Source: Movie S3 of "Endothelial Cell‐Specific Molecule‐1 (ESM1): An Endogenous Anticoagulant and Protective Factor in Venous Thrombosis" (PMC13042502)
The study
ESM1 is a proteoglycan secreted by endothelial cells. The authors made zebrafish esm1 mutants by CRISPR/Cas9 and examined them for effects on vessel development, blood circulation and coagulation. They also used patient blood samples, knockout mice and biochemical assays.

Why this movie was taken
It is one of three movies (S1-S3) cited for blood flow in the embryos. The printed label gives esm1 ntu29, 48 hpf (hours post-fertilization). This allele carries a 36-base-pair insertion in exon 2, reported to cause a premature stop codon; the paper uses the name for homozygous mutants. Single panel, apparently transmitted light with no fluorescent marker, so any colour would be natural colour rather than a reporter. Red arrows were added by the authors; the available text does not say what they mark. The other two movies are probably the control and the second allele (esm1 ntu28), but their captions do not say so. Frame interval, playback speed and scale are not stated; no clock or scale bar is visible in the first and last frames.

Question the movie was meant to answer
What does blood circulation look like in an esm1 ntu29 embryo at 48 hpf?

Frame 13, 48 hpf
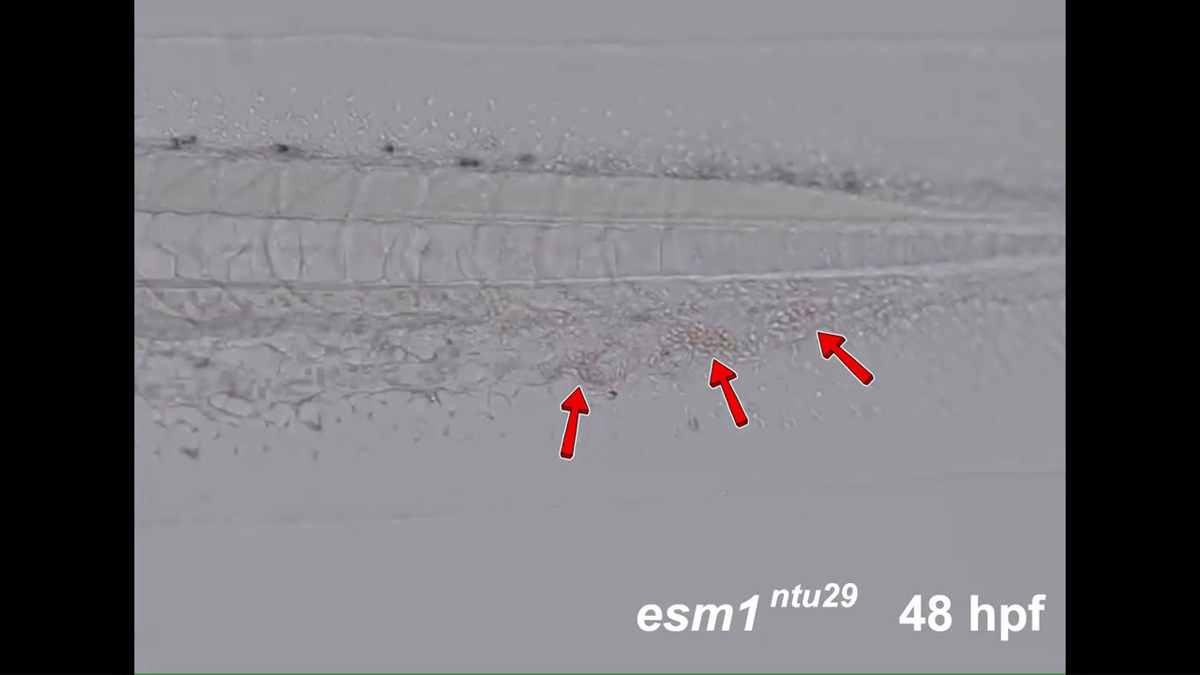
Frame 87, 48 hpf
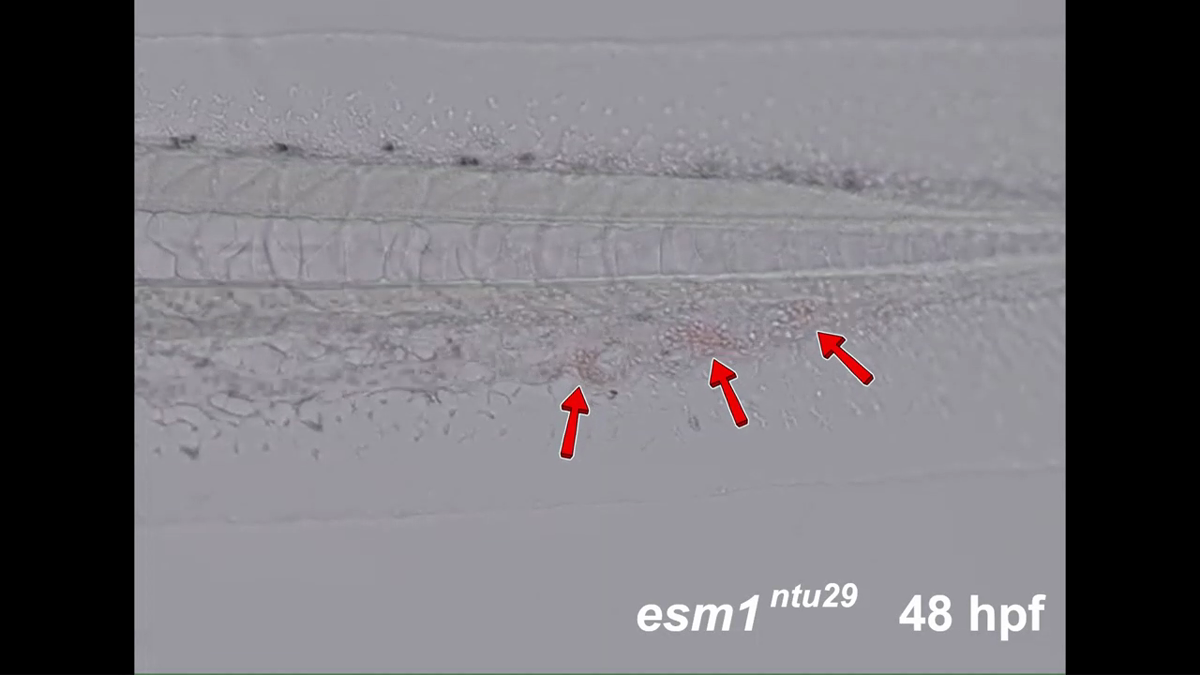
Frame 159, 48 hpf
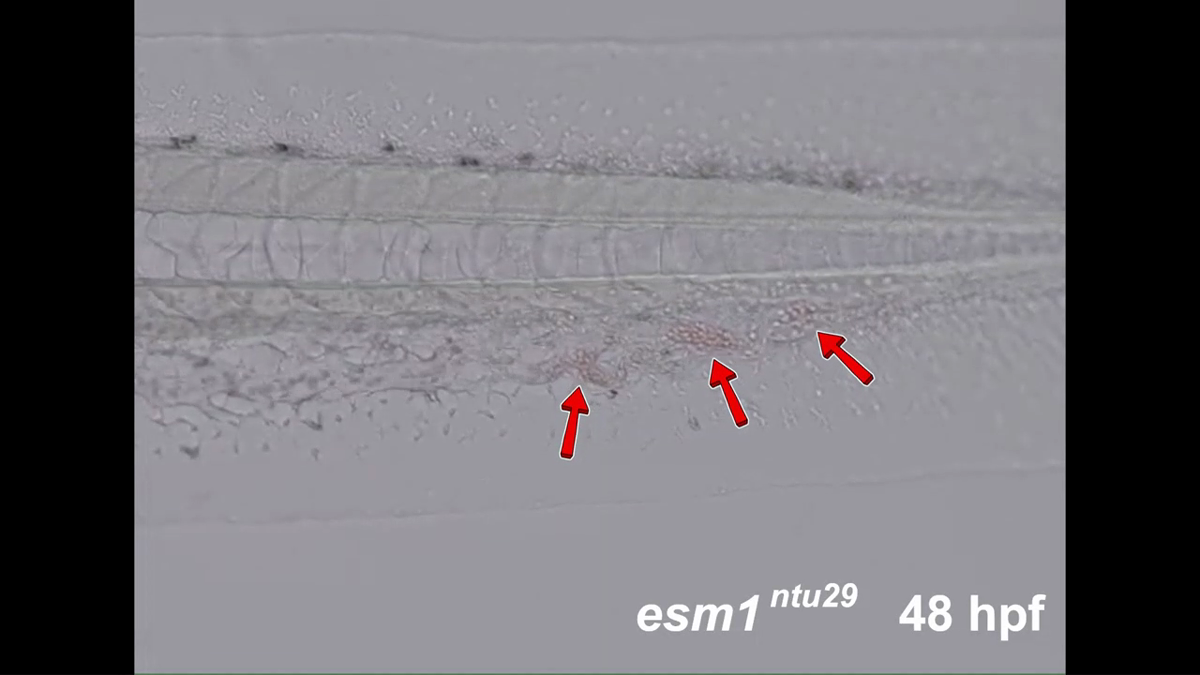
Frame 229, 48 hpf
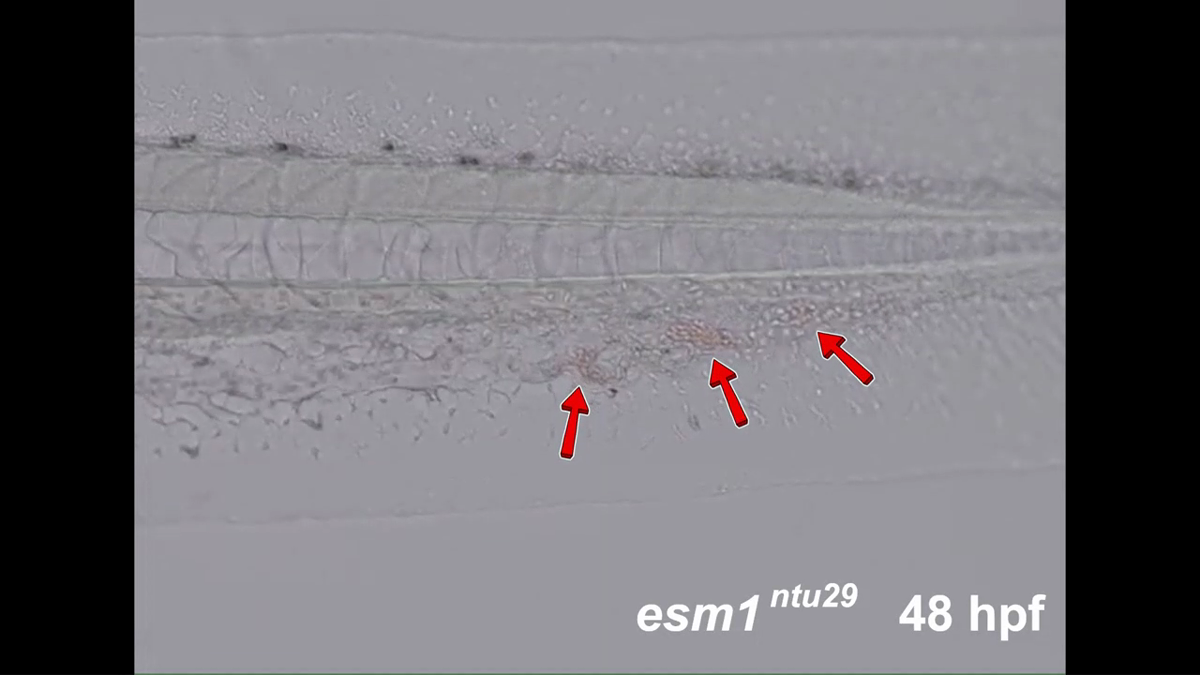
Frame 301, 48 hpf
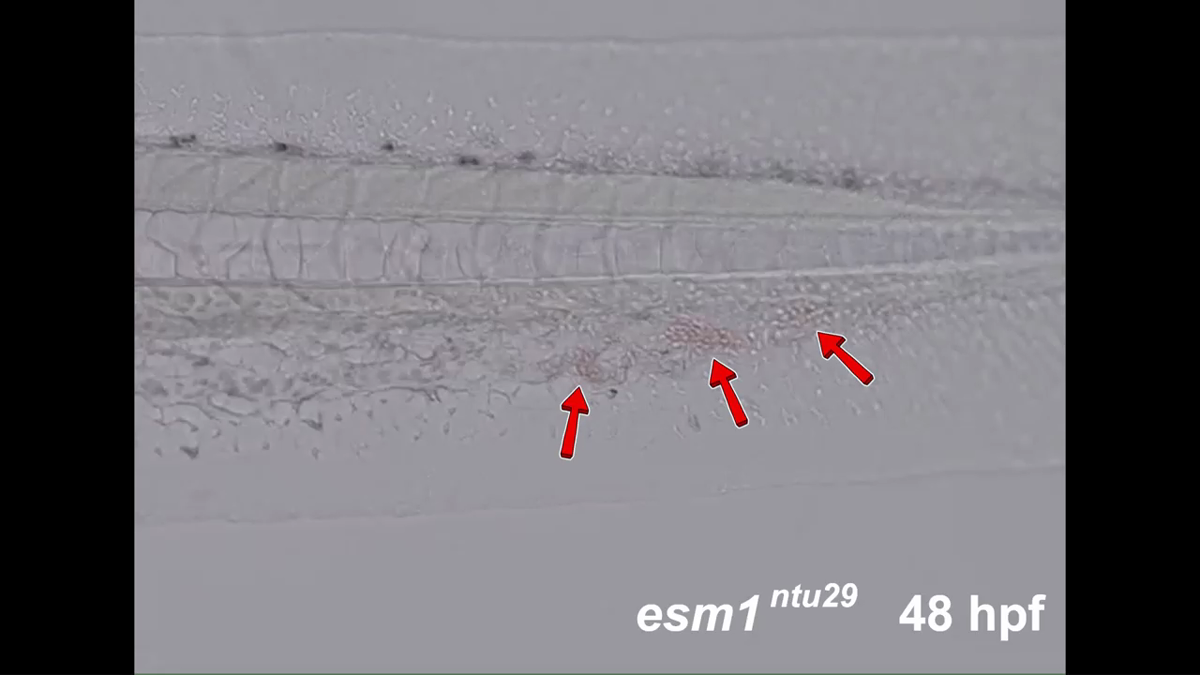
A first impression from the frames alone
The middle packed group rocks with the pulse, more at its trunkward end than at its tailward end. Seen, from the frame-by-frame notes: the packed cells keep their neighbours and move to and fro about every 15 frames, with a larger swing trunkward than tailward, while the notochord stays fixed. The arrows' own 12-frame cycle is separate. Inference: the group deforms like a soft plug anchored tailward and open to the venous pressure pulse. A blind-ended pocket closed at its tailward end would give the same gradient. The sampled contact sheets cannot confirm the rhythm on their own.

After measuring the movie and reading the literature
A packed blood-cell clump stretches with each heartbeat
In one clot-prone zebrafish embryo, one clump of red cells in the tail vein network sways at the rhythm of the blood pulse, at least twice as far at its trunkward end as at its tailward end, while blood still flows through the surrounding veins.

The first reader saw real motion. In this esm1 ntu29 embryo the middle arrowed clump of red cells sways along the body axis every 15.2 frames. Near its trunkward end it swings about 1.0 px either way, near its tailward end 0.3-0.45 px; the trunkward part swung further in 23 of 23 beats. Notochord and fin hardly move at this period (0.01-0.03 px), and tissue just above moves 0.08 px. Dense optical flow repeats the overall fall. The cells keep their pattern (correlation 0.89). The arrows' 12-frame wobble is separate.

The gradient is not perfectly smooth. Only 3 of 23 beats fall at every step, the extreme trunkward window moves less, and the row nearest the arrow breaks the order. The last 54 frames jump and cannot serve as a check.

The rhythm is that of blood flow in the same embryo's aorta and trunk vein; the heart is out of view. Blood runs round the tail loop, along the clump's lower side and into a junction at its trunkward end, with trunkward motion measurable on either side. Directly under the clump its speed could not be measured.

In 23 of 23 beats the clump lies tailward when the vein is slow and trunkward when it is fast (median r 0.55); the aorta agrees in 21 of 23 but weakly. This argues against a pressure pulse pushing in from the trunkward end. My reading is a soft aggregate held tailward, drawn downstream and recoiling (about 55%). Unclotted cells in a pocket closed tailward remain a serious rival (about 30%). Small lags along the clump hint at a drive from the tail side, but the tailmost group does not show a clear lead. Attachment, clotting and force are untested.

It does not generalise. Two other groups in this fish move 0.13-0.22 px. In ntu28, one group rocks faintly at the beat (0.135 px) with the opposite order, and the other hardly at all; the method recovered most of an added motion. The control had no evident group to test.

The paper reports accumulation, slower flow and normal heart rate, and calls it thrombosis (Figures 4-6 and the supplement checked). The passages read do not treat motion within clumps. Cardiac movement of an attached thrombus is known in human arteries, and clots lodge in this plexus in smarca5 mutants. What remains new is one measured strain gradient and its phase. The decisive test is a vessel and fibrin marker with fast imaging, a brief heart stop and fibrinolysis.

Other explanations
(1) Unclotted packed cells in a side pocket closed tailward, moved by suction or exchange at its trunkward mouth: fits gradient, kept neighbours and phase. Not excluded; about 30%. (2) First reader's pressure pulse pushing in from the trunkward end: about 5%; it predicts tailward motion at the surge, opposite in 23 of 23 beats, though pressure itself was not measured and need not be in phase with flow. (3) Gradient largely made by static tissue overlapping tailward cells: about 10%; dense flow and kymograph argue against it, single-spot scatter and the broken lowest row argue for some bias. (4) Stage drift, whole-tissue pulsation, arrow or codec artefact: rejected for axial motion (controls 0.01-0.08 px; arrow period 12).
Direction of drive is weak evidence: the trunkward part lags x=735 by 0.25 frame (0.03-0.49) and x=745 by 0.43 (0.13-0.72), the left group lags by 0.99 (0.39-1.66), but the third, tailmost group does not differ (-0.31, -0.97 to 0.32). Viscoelastic lag would also do.

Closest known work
Nearest opened: PMC12398401 (opened, passages), human free-floating arterial thrombus, described as wall-adherent, with blood around its distal part and cyclic movement with the cardiac cycle. Same: attached mass, freer end, cardiac rhythm. Differs: human artery; no strain map in passages read. PMC8594921 (opened, passages): smarca5 zebrafish mutants form red-cell clots in the caudal vein plexus that migrate or break off, then lodge; same site and age, no beat-by-beat motion in passages read. PMC5054008 (opened, passages): single red cells attach, bend and hang on pillars of the plexus; no hit for oscillation or pulsation. Not opened, abstract openings only: PMC12520524 (fibrin fatigue under pulsatile flow), PMC2664803 (heartbeat read from zebrafish peripheral vessels). Left as new: a label-free displacement gradient and its phase within one aggregate in an embryonic venous plexus.

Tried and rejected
Raw intensity spectra were dominated by arrows. Local stream speed under the group: static texture gave 0 px; with static texture removed, correlation was 0.01-0.07, no usable speed, and the fin control returned undefined values. Systolic flow estimates have low correlation (about 0.2), so 'fast', not a number. Control-movie pulse period not settled. The earlier draft said ntu28 groups move 0.1 px or less at the beat; a check raises that to 0.135 px with a real beat peak. No physical scale or stated frame interval.

